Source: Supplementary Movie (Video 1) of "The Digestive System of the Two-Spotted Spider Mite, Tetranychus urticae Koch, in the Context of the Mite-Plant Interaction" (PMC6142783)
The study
The authors describe the anatomy of the digestive tract of adult female two-spotted spider mites using histological sections, microscopy and tracer dyes, and test properties of its compartments.

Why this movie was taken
It is part of the functional description of the midgut, which consists of caeca (blind pouches), a central ventriculus and a posterior midgut. A living adult female from a bean-reared population is filmed with a Canon camera, in colour and without fluorescent markers. 50% glycerol with 0.1% Tween 20 was brushed on the back to make the cuticle more transparent. The mite's two dark spots are internal gut content seen through the semitransparent cuticle. Single panel; the green background is probably a leaf, but this is not stated. Frame interval, playback speed and scale are not given, and many frames are duplicates.

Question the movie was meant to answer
What, if anything, happens to the position of the gut contents over time in a living mite, and in which parts of the gut?

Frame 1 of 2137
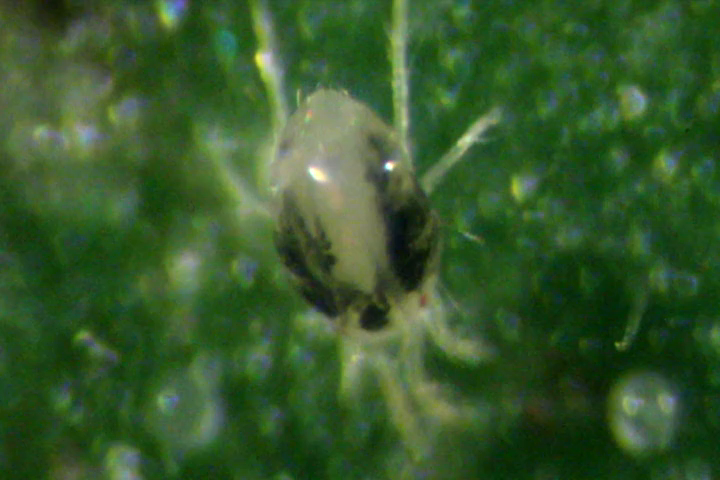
The mite's midgut is a set of connected chambers holding leaf-cell contents, seen through the back of a living female. Spider mites pierce single mesophyll cells with a stylet and suck out the contents (PMC4961969). The meal enters the central ventriculus, which opens to paired lateral caeca; residues end up in the posterior midgut and leave as faecal pellets. In this species, digestive cells bud off the caecal epithelium, float free in the lumen and darken as they fill with waste (PMC9427735), so dark content is probably a mix of such cells and ingested material. The movie asks whether the content is stirred or shifted, and in which chambers.

A red, eye-like spot and a cluster of legs probably mark the head; the rounded, bristled opposite end fits the rear. Dark content is concentrated along both flanks, where the caeca lie, and is unequal, dense and nearly continuous on one side but patchy on the other, with pale gaps. A compact dark mass sits at the midline near the presumed head end, perhaps in the front of the ventriculus. The central strip and rear are pale. The posterior midgut is known to run along the dorsal midline, walled off from the caeca by large cells (PMC9427735), so the strip may be partly that chamber. One frame cannot show movement; this is the baseline.

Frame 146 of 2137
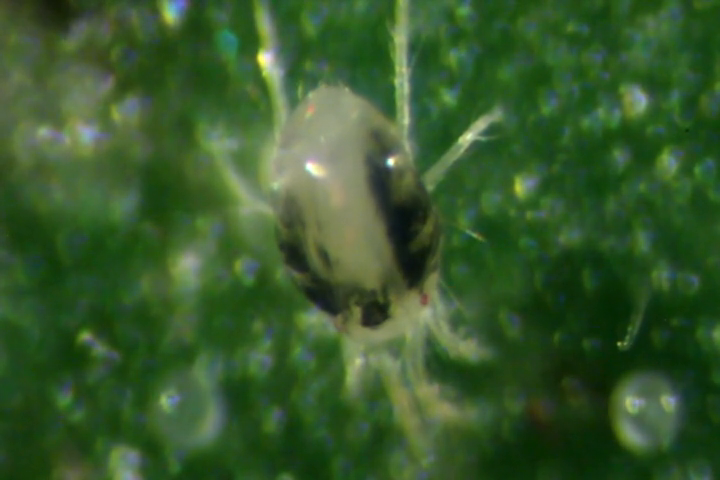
The midgut contents are being moved while the mite stands still: its legs and body outline hold position, yet the dark material rearranges within both flanks, so walking cannot account for it. On the patchy flank, the lobed inner patch shrinks to a narrow streak early on. Dark material then gathers toward the rear of that flank, and later the rear clears as the mid-flank darkens. This suggests content shuttling back and forth along a caecum rather than steady one-way transport. On the other flank, the content forms a smoother, more continuous column along its inner edge, with shifting pale gaps farther out.

Contractions of muscles around the gut probably squeeze the caeca, although body-wall muscles acting through the haemolymph could do the same. Such mixing would bring food and free digestive cells together. The compact mass near the head stays in place while its margins change, and the pale central strip and rear show no clear transfer of dark material.

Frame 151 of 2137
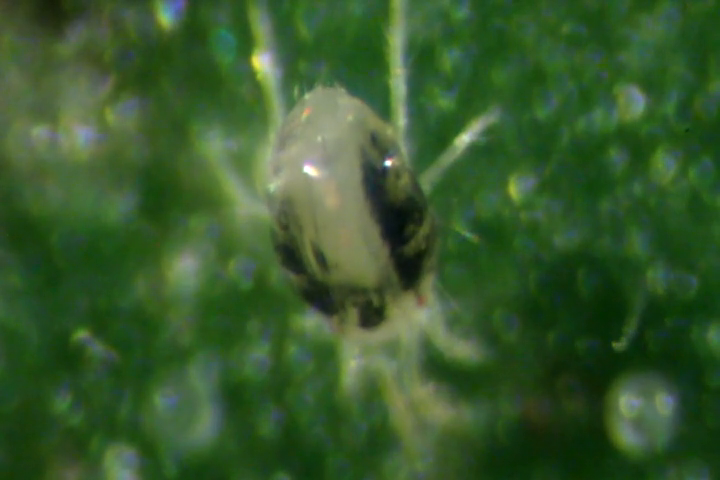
The midgut contents largely hold their position over this short interval, so no clear transfer between chambers can be claimed. The long dark column in the fuller caecum, the narrow inner streak on the patchy flank and the compact mass near the head all keep their places relative to the body. The mite and the leaf surface shift together, so the animal has not walked. Contractions may be pausing, or may simply be too slow to register in so few frames.

The focus moves up from the leaf to the mite's back, so the newly distinct gaps and the darker spot at the rear of the fuller caecum need not be new movement. The column's inner margin now looks uneven, so the smoothness I described earlier was at least partly blur. The uneven edge probably reflects clumped contents or folds in the caecal wall, but single digestive cells cannot be identified here.

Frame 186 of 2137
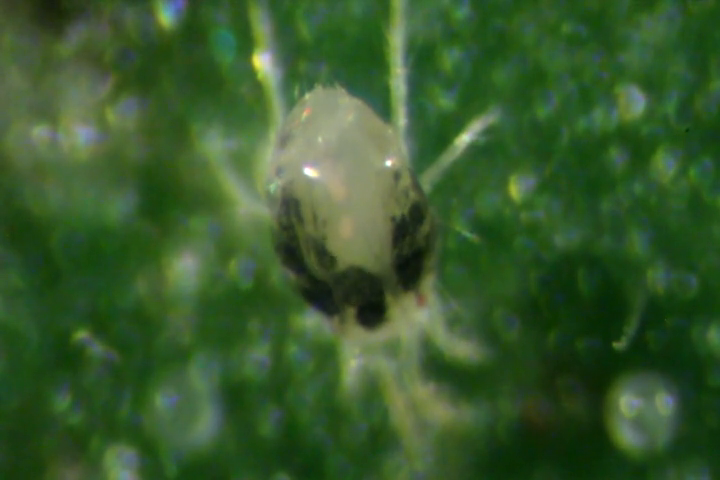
The midgut now passes contents between its chambers: the fuller caecum empties from its rear toward the head, while the front of the ventriculus fills. The caecum's rear inner edge thins and breaks up first. A dark bridge then joins its head end to the midline mass, which swells into a broad, rounded patch. As the fuller side fades to scattered clumps, the opposite caecum's inner streaks darken and lengthen rearward, so some material probably crosses through the ventriculus into it.

The body and legs stay still and the focus holds, and loss on one side matches gain at the midline, so simple sinking out of view is a poorer explanation. The rear-to-front, one-sided order suggests a contraction wave in the caecal wall, although local body-wall muscles could also squeeze it. The pale central strip stays pale, so the exchange takes place near the head end. My earlier picture of shuttling within one caecum was too narrow, since the two sides appear to share their contents.

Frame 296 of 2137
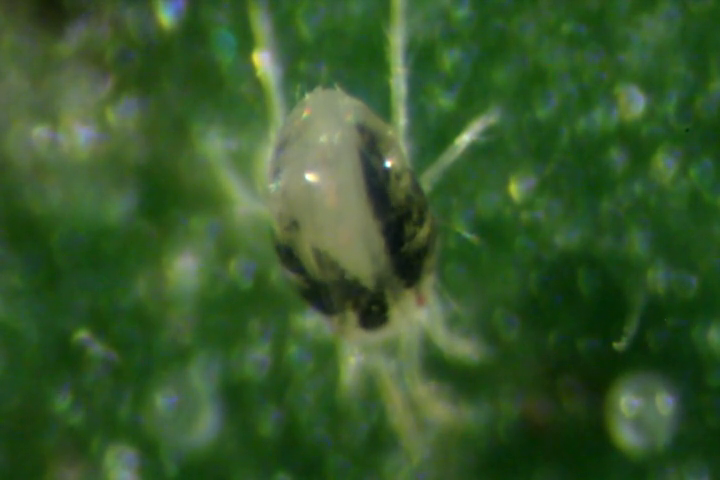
The midgut reverses the exchange: the caecum on the side of the visible eye spot refills while the opposite caecum empties. The front of the ventriculus gives up material first, its broad dark patch thinning and opening a pale gap as dark content returns to the inner edge of the eye-side caecum. The opposite caecum stays well filled until about midway, then clears from its rear and inner part toward the head. Over the same period the eye-side column lengthens rearward until it nearly reaches the hind end, and intermittent dark patches at the front of the ventriculus mark the likely route.

The mite stands still, so this is internal flow, and it strengthens the case that the caeca share contents. Alternating contraction and relaxation of the two caecal walls probably drives it, with the relaxed side filling passively. The pale central tissue yields as the column swells, but no dark material visibly enters the rear midline, so this looks like mixing rather than passage toward the posterior midgut.

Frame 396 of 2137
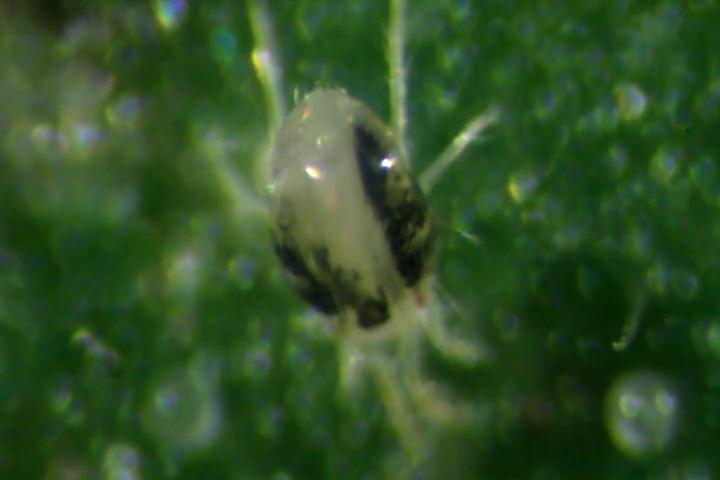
The midgut now shifts contents locally near the head end instead of swapping them between sides. The eye-side caecum holds its long, full column, with only its outer clumps and pale gaps rearranging. In the opposite caecum, the diffuse inner material first draws out into thin streaks, then gathers into a compact, lobed clump farther back. The dark band linking that caecum to the front of the ventriculus changes shape repeatedly and ends broken into scattered clumps with pale tissue between them.

The ventricular front therefore probably supplies the returning material, pushed by a small local contraction, although clumps rising into view could contribute. Because the opposite caecum regains inner content without visible loss from the eye side, strict left-right alternation, as I suggested earlier, looks too simple; each chamber may contract semi-independently. The compact midline mass persists but changes internally, losing its pale central spot, and the rear midline receives no visible dark material, still consistent with mixing.

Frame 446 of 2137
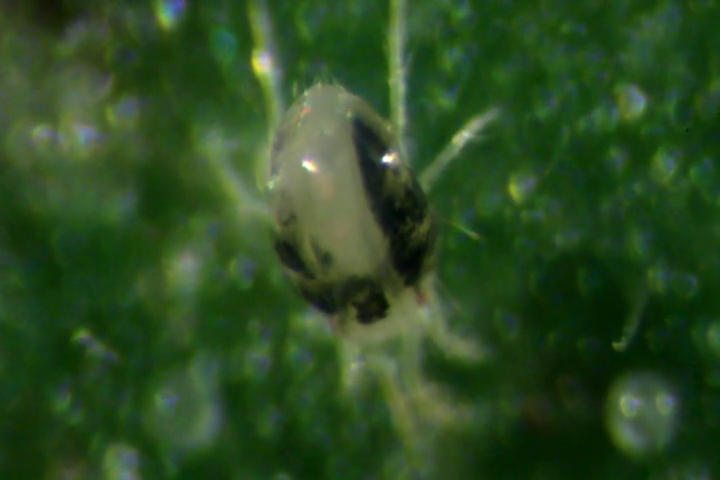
The front of the ventriculus refills, drawing at least partly on the opposite caecum, so the local exchange near the head end has reversed. The scattered clumps that lay between that caecum and the midline merge first into a broad dark band across the front. Meanwhile the caecum's inner lobed clump shrinks to a pair of short streaks and then a faint remnant. Its outer patch stays dark, so only the inner part has emptied.

The band later draws together into a rounded mass around a paler centre, which suggests that the contents are being turned over inside the chamber as well as passed through it. The body slides slightly rearward as this happens, so the gathering may be partly a change of view. The eye-side caecum stays full and its column keeps its length. The band reaches toward that caecum midway, but a pale gap separates them at the end, so no crossing is evident. This supports semi-independent contractions, probably a squeeze of the opposite caecum's inner wall while the ventricular front relaxes. The rear midline still receives no dark material.

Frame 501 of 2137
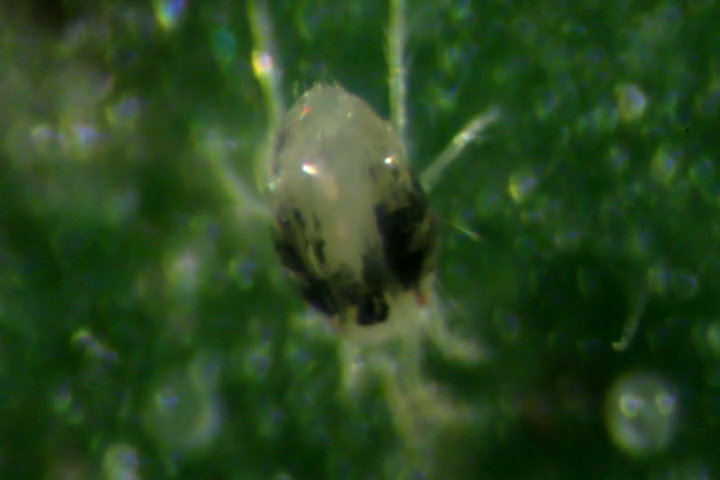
The eye-side caecum empties again from its blind rear end toward the head, repeating the rear-to-front sequence seen earlier. Its dark column withdraws steadily from near the hind end to about mid-body, while the content ahead of the retreating edge bunches into a broader, denser mass. That is what a contraction wave travelling along the caecal wall would produce, squeezing the tip shut and piling material up in front of it. The legs and outline stay still, so whole-body movement is not the cause.

The opposite caecum begins to gain thin streaks, extending rearward, while the ventricular front's band thins. A diffuse dark bridge from the eye-side caecum to the midline appears only near the end. The first refill therefore probably came from the ventricular front, with eye-side material following into the space. The repeat suggests that large waves recur between the smaller local exchanges, so the chambers are less independent than I proposed. The rear midline still receives no dark material.

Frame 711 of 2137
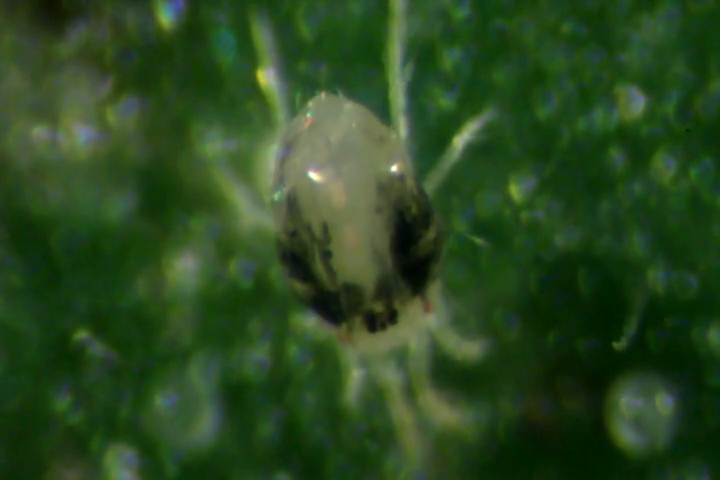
The midgut first completes the previous wave, then the eye-side caecum pushes contents into its blind rear end and clears it again, so flow along this chamber runs both ways. At the start the ventricular front swells into a broad dark band as the eye-side caecum finishes discharging. The shortened column then extends partway back. Later the mid-caecum's inner part thins as a separate dark patch swells near the hind end, beyond a pale gap. A ring-like squeeze partway along the wall could split the contents this way, with the relaxed tip filling. The patch then stretches headward and rejoins the column before the tip empties rapidly, starting another large wave about 220 frames after the last, against about 320 between the first two.

The opposite caecum's inner streaks thin and fade, then return as a longer, lobed streak while the eye-side mid-caecum is still pinched and its tip still full. The front loses its band to separate lobes over the same period, so it, or the pinched mid-caecum through it, probably supplied that return. The mite leans slightly headward at the end, which may alter the view but is too small to explain these transfers. Rear-to-front emptying is thus only one phase of a reversible cycle. The rear midline stays pale, still favouring mixing.

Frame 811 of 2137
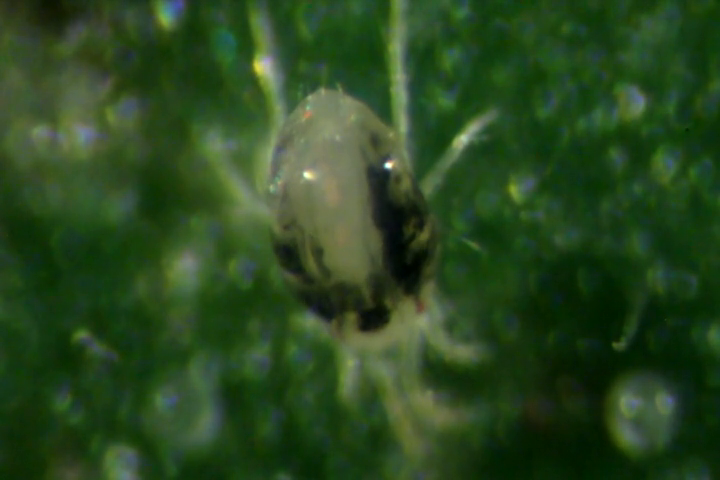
The two caeca complete a full exchange through the front of the ventriculus, first toward the opposite caecum and then back. The eye-side caecum begins by draining, its inner column breaking into sparse clumps, while the opposite caecum's inner streaks thicken into a dense lobed column joined to the ventricular front. That column then clears from its rear toward the head as the front darkens into a broad band. The eye-side column lengthens rearward meanwhile, ending long, dense and smooth-edged while the band thins.

The order of loss and gain fits a squeeze of one caecal wall driving contents into its relaxed partner, with the ventricular front as the passage. The full column bulges into the pale midline tissue, as a passively stretched sac would. Outer clumps persist along the eye-side mid-flank, but the opposite outer mid-flank darkens and then pales along with its inner column, so flow there is not confined to the inner lumen. This left-right reversal suggests I leaned too far toward independent contractions, though local exchanges also occur. The rear midline gains no dark content, still favouring mixing.

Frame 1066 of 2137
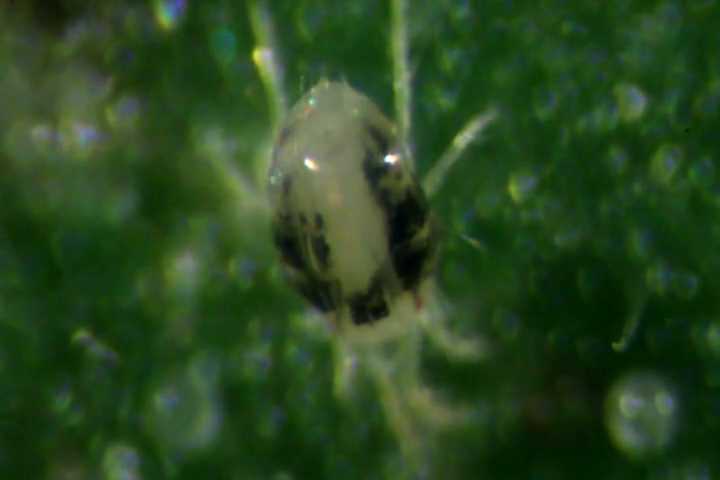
The eye-side caecum sends part of its contents forward and then relaxes, and this time its partner keeps what it gained. The full column first holds its length, then shortens and bunches at mid-body. Its inner edge next withdraws from the midline and a pale gap pinches off a small rear pocket, much like the earlier ring-like squeeze. Meanwhile the ventricular front darkens into a broad band, and the opposite caecum's inner streaks grow from small clumps near the head into a lobed column.

By the end the eye-side pocket has rejoined a continuous, slimmer column reaching toward the hind end, while the front band has thinned to a compact, ragged mass. The opposite column persists and extends rearward, so the ventricular front probably supplied both refilling sides. That makes it a shared reservoir as well as a passage, and strict left-right alternation is not required. The rear midline remains pale, so there is still no visible delivery to the posterior midgut.

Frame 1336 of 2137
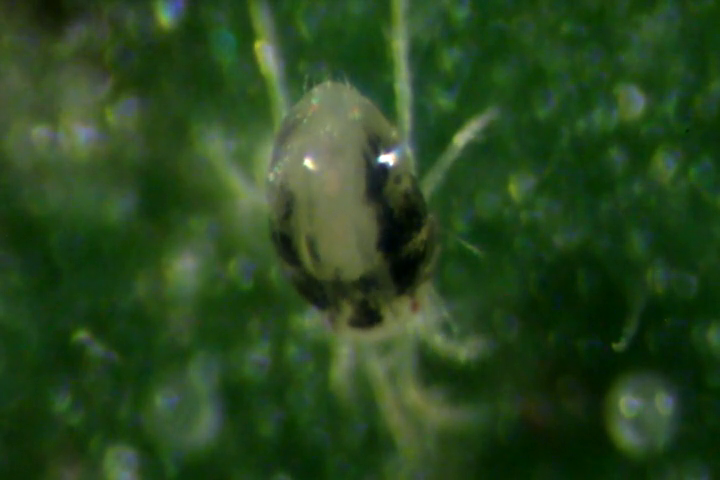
The midgut keeps cycling its contents, and the opposite caecum soon loses the column it had gained, so its retention in my last note was only a pause. That inner column first shrinks to a small clump near the head end while the eye-side column stays long and full. Faint streaks and outer clumps then return in the opposite caecum as the ventricular front pales. Its main refilling comes only when the eye-side caecum empties from its blind rear: the tip clears first, the content bunches toward mid-body, and the opposite inner streaks lengthen and thicken as it does. The eye-side column then extends rearward again. During that refilling the ventricular front darkens into a broad band and the opposite inner streaks retreat. By the end the band has thinned, the eye-side column is long and dense, and only a narrow streak remains opposite.

This order fits a large wave that sends eye-side material through the front chamber into its partner, then a return as the opposite caecum squeezes and the eye-side wall relaxes. The faint earlier return without visible eye-side loss shows that smaller exchanges with the front reservoir also occur. Outer clumps on the eye side largely stay put, but the opposite outer flank darkens and pales with the cycle. The rear midline receives no visible dark content, so the movement still looks like mixing.

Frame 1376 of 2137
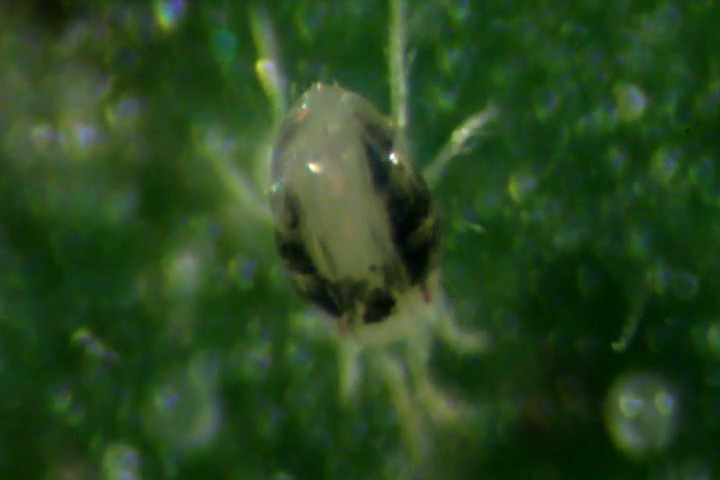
The ventricular front breaks up its dark band and then shows material on the side of the opposite caecum, while the eye-side caecum stays filled. A pale gap first opens in the band and widens, separating the midline mass from the eye-side column. Small dark clumps then appear between that mass and the opposite caecum. A local squeeze of the ventricular front probably redistributes its contents, but no full exchange between caeca is evident. The opposite caecum's short inner streak thins late, and the rear midline stays pale.

Near the end the mite itself turns and tilts: its front legs and head region shift against a stationary leaf. The gap opens before this turn, so it is internal, but the clumps appear during it and may partly have been turned into view. The eye-side column's slimmer look and the opposite flank's greater exposure at the end may likewise be partly a change of view. The tilt also reveals a second red eye spot on the opposite side, which firmly settles which end is the head; "eye side" remains only a label for the caecum I named earlier.

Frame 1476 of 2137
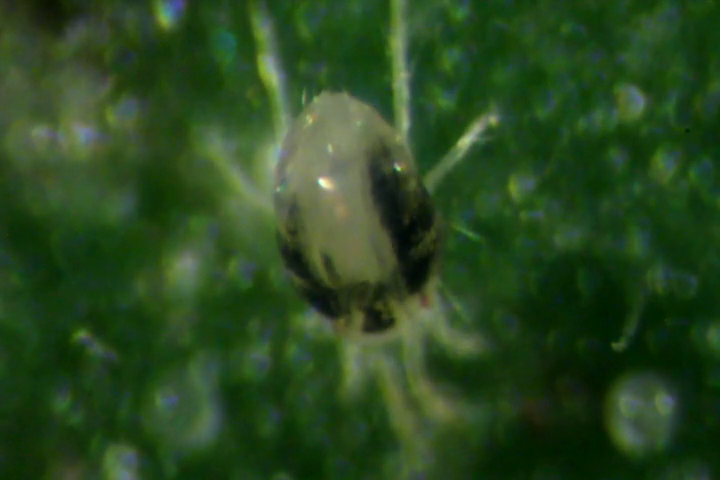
The ventricular front gathers its scattered clumps back into a continuous band, while the eye-side caecum stays filled for most of the interval and no full exchange between the caeca takes place. The clumps first spread and merge across the front. The opposite caecum's inner streak then condenses into a short, dark plug, stranded behind the band by pale tissue, and later softens and thins. A small volume is probably squeezed back and forth between that caecum and the front chamber, though some of the darkening could be clumps turning into view.

The compact midline mass breaks up internally and gains pale spots, so its contents also seem to be turned over in place. The eye-side column holds its length and looks broader, suggesting a relaxed, filled sac, until the last dozen or so frames, when its blind tip pales and shortens. The body shifts slightly headward over a stationary leaf, so part of the widening may be a change of view, but the tip pales too strongly for that and is probably beginning to contract. The rear midline again receives no visible dark content, so local mixing continues.

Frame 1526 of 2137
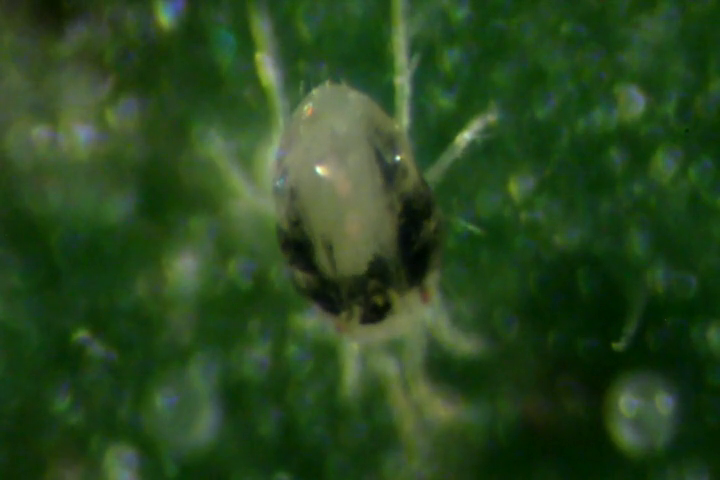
The eye-side caecum drives another large emptying wave from its blind rear end toward the head, ending the quiet spell of local exchanges. The rear tip clears first and its contents bunch into a broad, dense mass at mid-body, which then moves forward as the inner edge blurs toward the midline. A diffuse bridge reaches the ventricular front, where a dark lobe rises beside the caecum and merges into a broad band. This sequence again fits a contraction travelling along the caecal wall, with the front chamber receiving the load.

As the front fills, a thin streak returns at the caecum's rear, behind a partly pale stretch. The tip is probably relaxing and taking back a little material while the squeeze continues farther forward. The opposite caecum's inner streak lengthens only briefly, so the ventricular front seems to hold most of the transferred content. The body shifts slightly rearward, too little to explain this flow, and the rear midline stays pale.

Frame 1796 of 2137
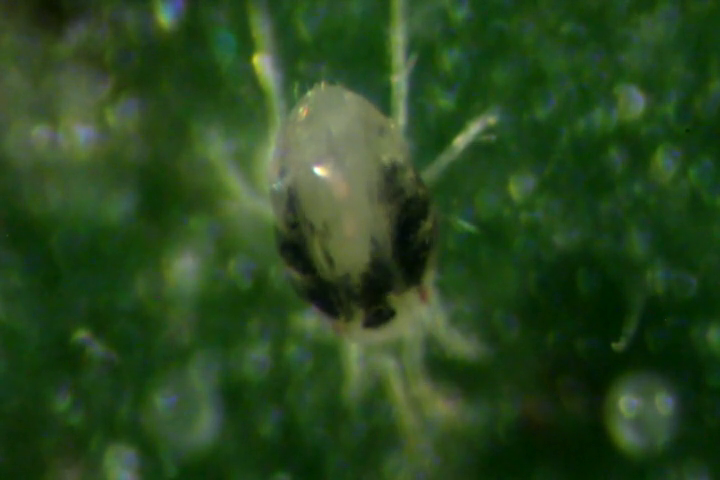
The eye-side caecum refills from the ventricular front, holds its load for much of the interval, then empties again from its blind end. First the front's dark lobe sinks and thins while the caecum's thin rear streak broadens into a continuous column reaching almost to the hind end, as expected if the wall relaxes and takes back what it had just expelled. The column then keeps most of its length, with only its density varying. In the last part its rear clears, the content bunches at mid-body with a diffuse inner edge, and a dark lobe rises again in the front chamber, about 310 frames after the previous large wave.

The opposite caecum works on its own meanwhile. Its inner streaks fade as the eye side refills and lengthen again midway. Then its mid-flank pales while a faint dark patch appears near its hind end, before the pattern reverses. Its contents probably shift briefly into a relaxed tip and back, with no large eye-side loss. As the eye-side wave begins, its inner streaks lengthen once more. Both caeca thus draw on the ventricular front as a shared reservoir, but each can also move its own contents. The legs stay in place, and the rear midline remains pale, again favouring mixing.

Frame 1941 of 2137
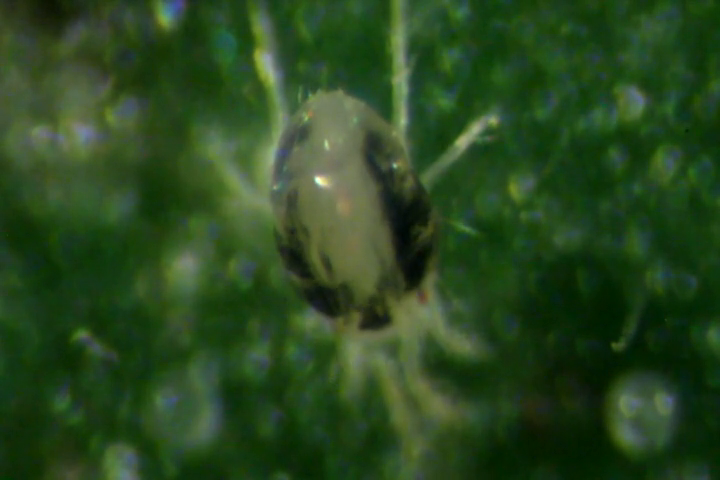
The ventricular front fills to its peak and then discharges rearward, and this time both caeca take up content toward their blind ends. The eye-side caecum first finishes its emptying wave, its inner column thinning and breaking up as the front becomes one broad dark mass and the opposite caecum's inner streaks thicken for a short time. The flow then reverses quickly: the eye-side column lengthens nearly to the hind end while the front and the opposite inner streaks thin. Later the column holds its length, and the front wanes to scattered clumps around the compact midline mass.

In the opposite caecum, an outer patch at mid-flank fades and a diffuse dark patch then appears and persists near the hind end, so its tip probably relaxes and receives content shifted from farther forward. The rear of the body moves slightly headward, so a change of view may contribute there, but it cannot explain the long eye-side refill. Simultaneous rear filling argues further against strict left-right alternation, and probably reflects a squeeze of the front chamber with both tips relaxed. The rear midline stays pale.

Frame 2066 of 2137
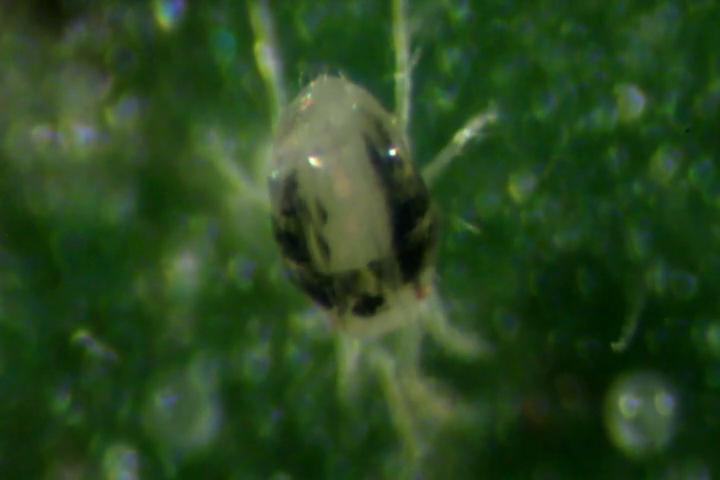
The ventricular front takes up a small load and passes it locally, while the eye-side caecum keeps most of its long column. A dark lobe first appears where that caecum meets the front chamber, then spreads into a thin band behind the midline mass. The band fades and darkens again, without the column shortening as it does in a large emptying wave, so only a small volume was probably squeezed out near the caecum's head end.

In the opposite caecum, the hind-end patch holds, then fades and is gone by the end, when the mid-flank looks darker and the inner streak reaches farther rearward as two lobes. The blind tip probably squeezed its contents headward, so the filling noted earlier was temporary. However, the mite's body shifts rearward and tilts on planted legs late on, exposing more of this flank and pale tissue ahead of the midline mass, so part of that gain may be a change of view. The rear midline stays pale, still favouring mixing.

